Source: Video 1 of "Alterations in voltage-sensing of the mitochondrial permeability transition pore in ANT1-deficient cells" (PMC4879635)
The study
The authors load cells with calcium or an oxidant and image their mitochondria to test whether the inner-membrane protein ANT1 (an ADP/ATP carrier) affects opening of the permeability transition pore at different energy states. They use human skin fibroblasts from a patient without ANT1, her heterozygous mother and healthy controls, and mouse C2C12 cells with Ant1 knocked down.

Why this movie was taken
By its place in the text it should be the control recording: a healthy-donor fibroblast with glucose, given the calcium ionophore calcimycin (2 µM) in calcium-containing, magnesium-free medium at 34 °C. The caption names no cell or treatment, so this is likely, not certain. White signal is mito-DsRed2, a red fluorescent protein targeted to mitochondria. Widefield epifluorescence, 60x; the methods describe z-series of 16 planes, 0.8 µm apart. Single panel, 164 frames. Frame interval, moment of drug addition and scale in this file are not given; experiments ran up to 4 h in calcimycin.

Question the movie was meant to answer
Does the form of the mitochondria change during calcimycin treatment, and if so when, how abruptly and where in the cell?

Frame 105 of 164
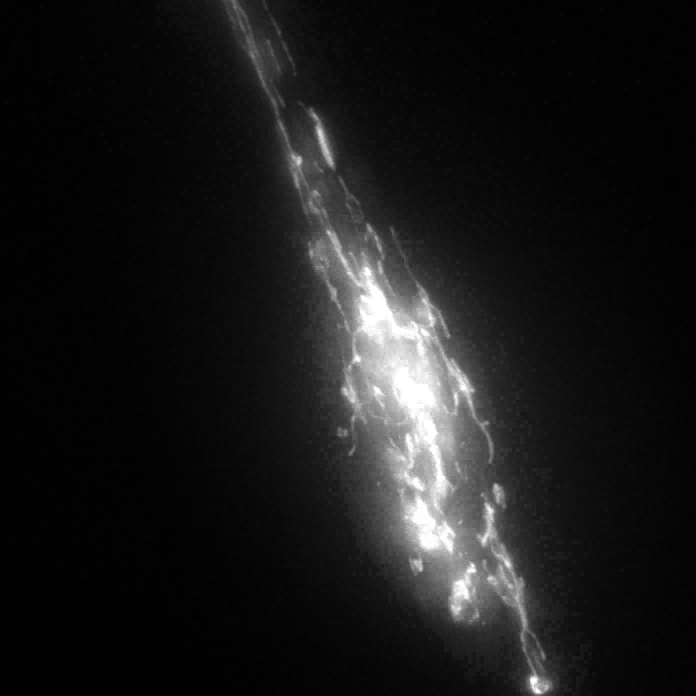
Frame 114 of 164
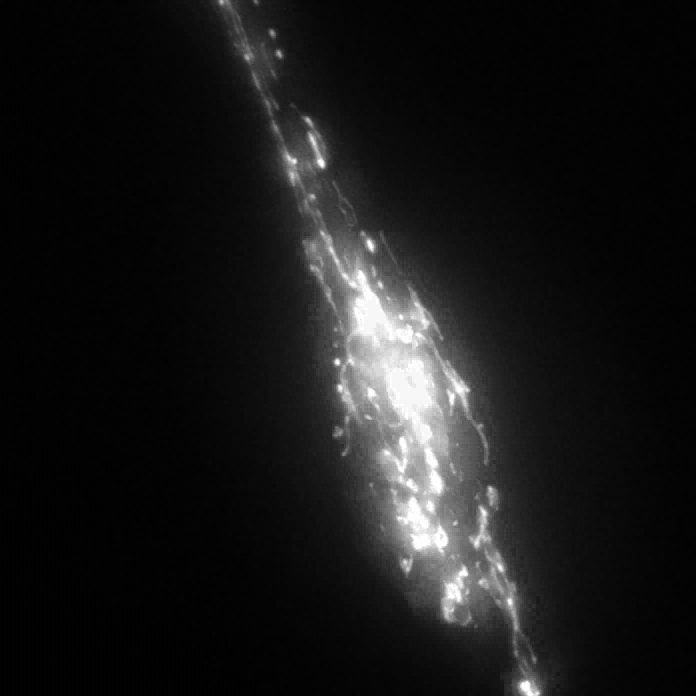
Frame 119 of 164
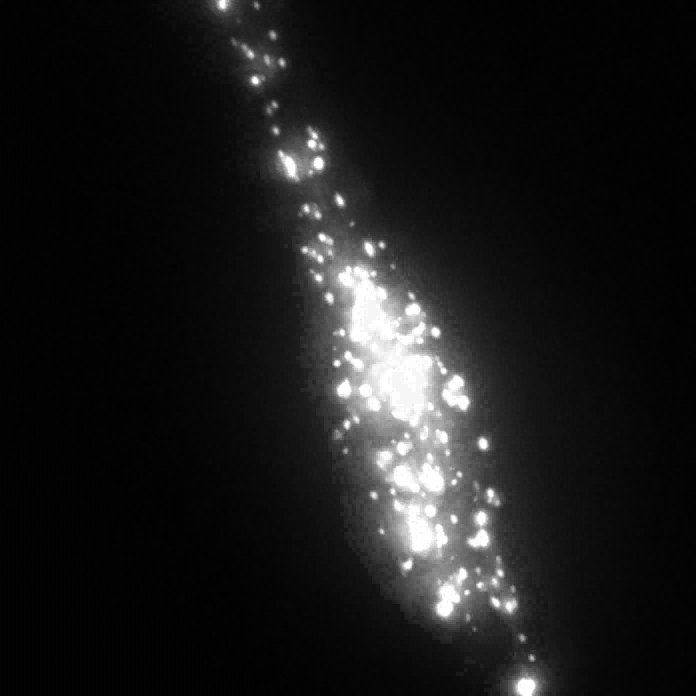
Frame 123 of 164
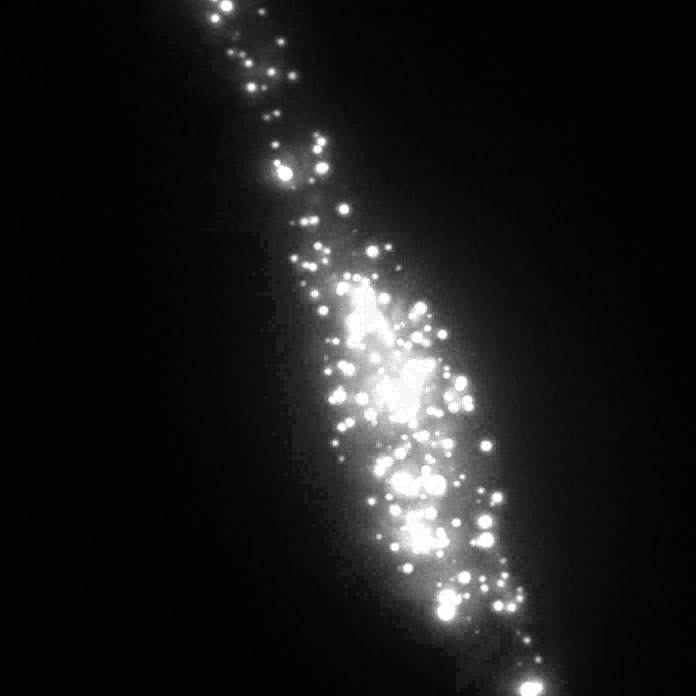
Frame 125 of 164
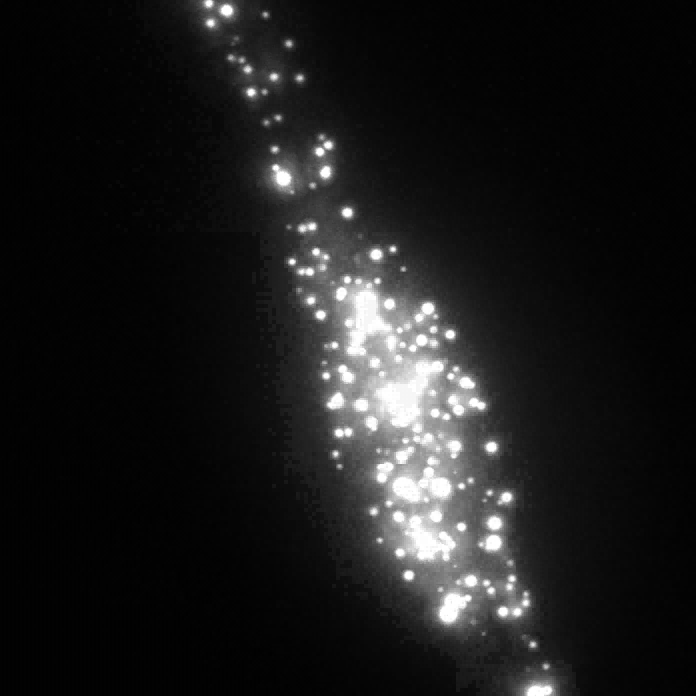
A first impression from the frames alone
Abrupt, staggered tubule-to-bead conversion with no clear wave. Frames show a network still tubular at 112, with first beads at distant sites by 113-114 and nearly every resolvable mitochondrion beaded by 118-119. Neighbours switch at different frames, yet each thread switches within one or two. A shared trigger with an individual threshold per mitochondrion would produce this (inference). Earlier local curling never spread, so this looks like a separate regime and not an acceleration of the slow changes. Pore opening is plausible from established work on calcium overload, but DsRed2 shows only form.

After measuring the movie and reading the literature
Mitochondria bead at staggered times without clear wave
In one human skin cell, nine mitochondria that could be followed by eye turned from threads into beads at different moments spread over about seven movie frames, and no front was seen crossing this cell or two others that were mapped.

What cannot be tested comes first: the file shows only form. There is no cyclosporin A, voltage, calcium or untreated recording, so pore opening and light damage cannot be decided here.

What is seen is solid. The mitochondria stay thread-like for about two thirds of the movie, then bead; blob contrast rises about 1.7-fold between frames 113 and 133, after a slow earlier creep. Nine of eleven chosen mitochondria could be scored by eye. First beads come at 113, 115 (three), 117 (two), 118 and 119 (two). One thread in the process switches at 113 and its neighbour at 118. Most of each change takes one or two frames, but this sharpness rests on the eye: the automatic index agreed in six of nine, and image tiles, which mix mitochondria, give 20-80% widths near four frames.

No strong front crosses the cell. A plane explains 0.3-4.5% of the variance in tile switch times, against 97% for an artificial wave. Weak clustering is present, hardly above that of a quiet window at 24 px but clear at 16 px (p=0.0015), so full independence is not shown. The first reader's spatial order is loose, since the process holds early and late threads.

Beading recurs in four of five other movies opened; the fifth uses another dye. It is abrupt in three. Two were mapped, both without a strong front, one with weak clustering. In the C2C12 movie the process beads well before the body, a counter-case to absent spatial order.

The paper shows this same cell in Fig 1D and an abrupt average drop in Fig 1E, which it calls permeability transition. If Fig 1E is this movie, the stagger lasts about ten minutes; that is inference. Thread-to-ball change with calcein loss favours pore opening, whereas the authors themselves name other swelling routes. Matrix calcium plateaus within 30 minutes, long before beading, so a threshold crossed by rising calcium alone is doubtful. A common trigger with private thresholds and chance opening under a common risk remain equally possible.

Asynchronous opening is already known: ferutinin acts at different times on different mitochondrial subpopulations in dark field (PMC13192729), and single mitochondria lose voltage all at once (PMC11701880). What remains new is small: switch frames for nine mitochondria in one cell, and a spatial test in three. It is a new case of a known kind.

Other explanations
1. Non-pore swelling or late ionic/ATP collapse with rounding, about 18%: admitted by the authors as possible; fits a shared window long after calcium has plateaued; needs extra variation for five-frame differences between neighbours. Untested.
2. Calcium-driven fission without pore opening, about 10%: A and C give two or more beads; G and D give mainly one, so fission alone is insufficient.
3. Spreading wave of calcium or oxidants: about 5% in this cell (R2 0.003-0.045 against 0.97 for a synthetic wave). Weak clustering in main and s3, and process-first beading in s6, count in favour of some local influence; a wave faster than one frame cannot be excluded.
4. Light damage alone: cannot be tested, no untreated recording.
5. Codec, focus or lamp artefact: below 2%.
'Separate regime from earlier curling': the index steps sharply, but it also crept up beforehand; not established.

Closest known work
Nearest: PMC13192729 (opened, passages; 2026 preprint): after ferutinin, loss of dark-field signal, read as PTP opening, occurs at different times in different subpopulations of mitochondria, whereas valinomycin acts on all at once. Same: asynchronous event within cells. Differs: ionophore, scatter readout, ROIs with several organelles, no spatial test in the passages read.
PMC11701880 (opened, passages; 2025): fast complete TMRM loss in single mitochondria counted as unit mPTP openings with stepwise ferutinin, in cells including fibroblasts. Differs: voltage readout, stepped dose.
PMC4879635 (source, opened): same cell, abrupt average step.
PMC5487341 (not opened, abstract opening only): cautions on ionophores as mPTP inducers.
Left as new: only the per-thread switch frames and the spatial test for calcimycin swelling in this movie.

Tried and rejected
Rejected: planar wave (synthetic positive and negative controls), contrast and intensity as predictors of switch time, codec repeats, lamp ramps. Came out against my reading: tile widths 3.7-4.3 frames; automatic index wrong in 3 of 9 traces; Moran significant in main (p 0.04, 0.025, 0.0015) and s3 (p 0.017); plane p=0.012 at 16 px; s6 beads its process early; matrix-calcium plateau long before onset; slow pre-transition rise of the index. Not run: dependence on length or diameter, per-thread scoring in s3, s4, s8, maps for s6 and s8, blinded scoring. Not runnable: cyclosporin A, voltage, calcium, untreated light control, ANT1-null fibroblasts. Literature search covers titles and abstracts only; older work may be missed.

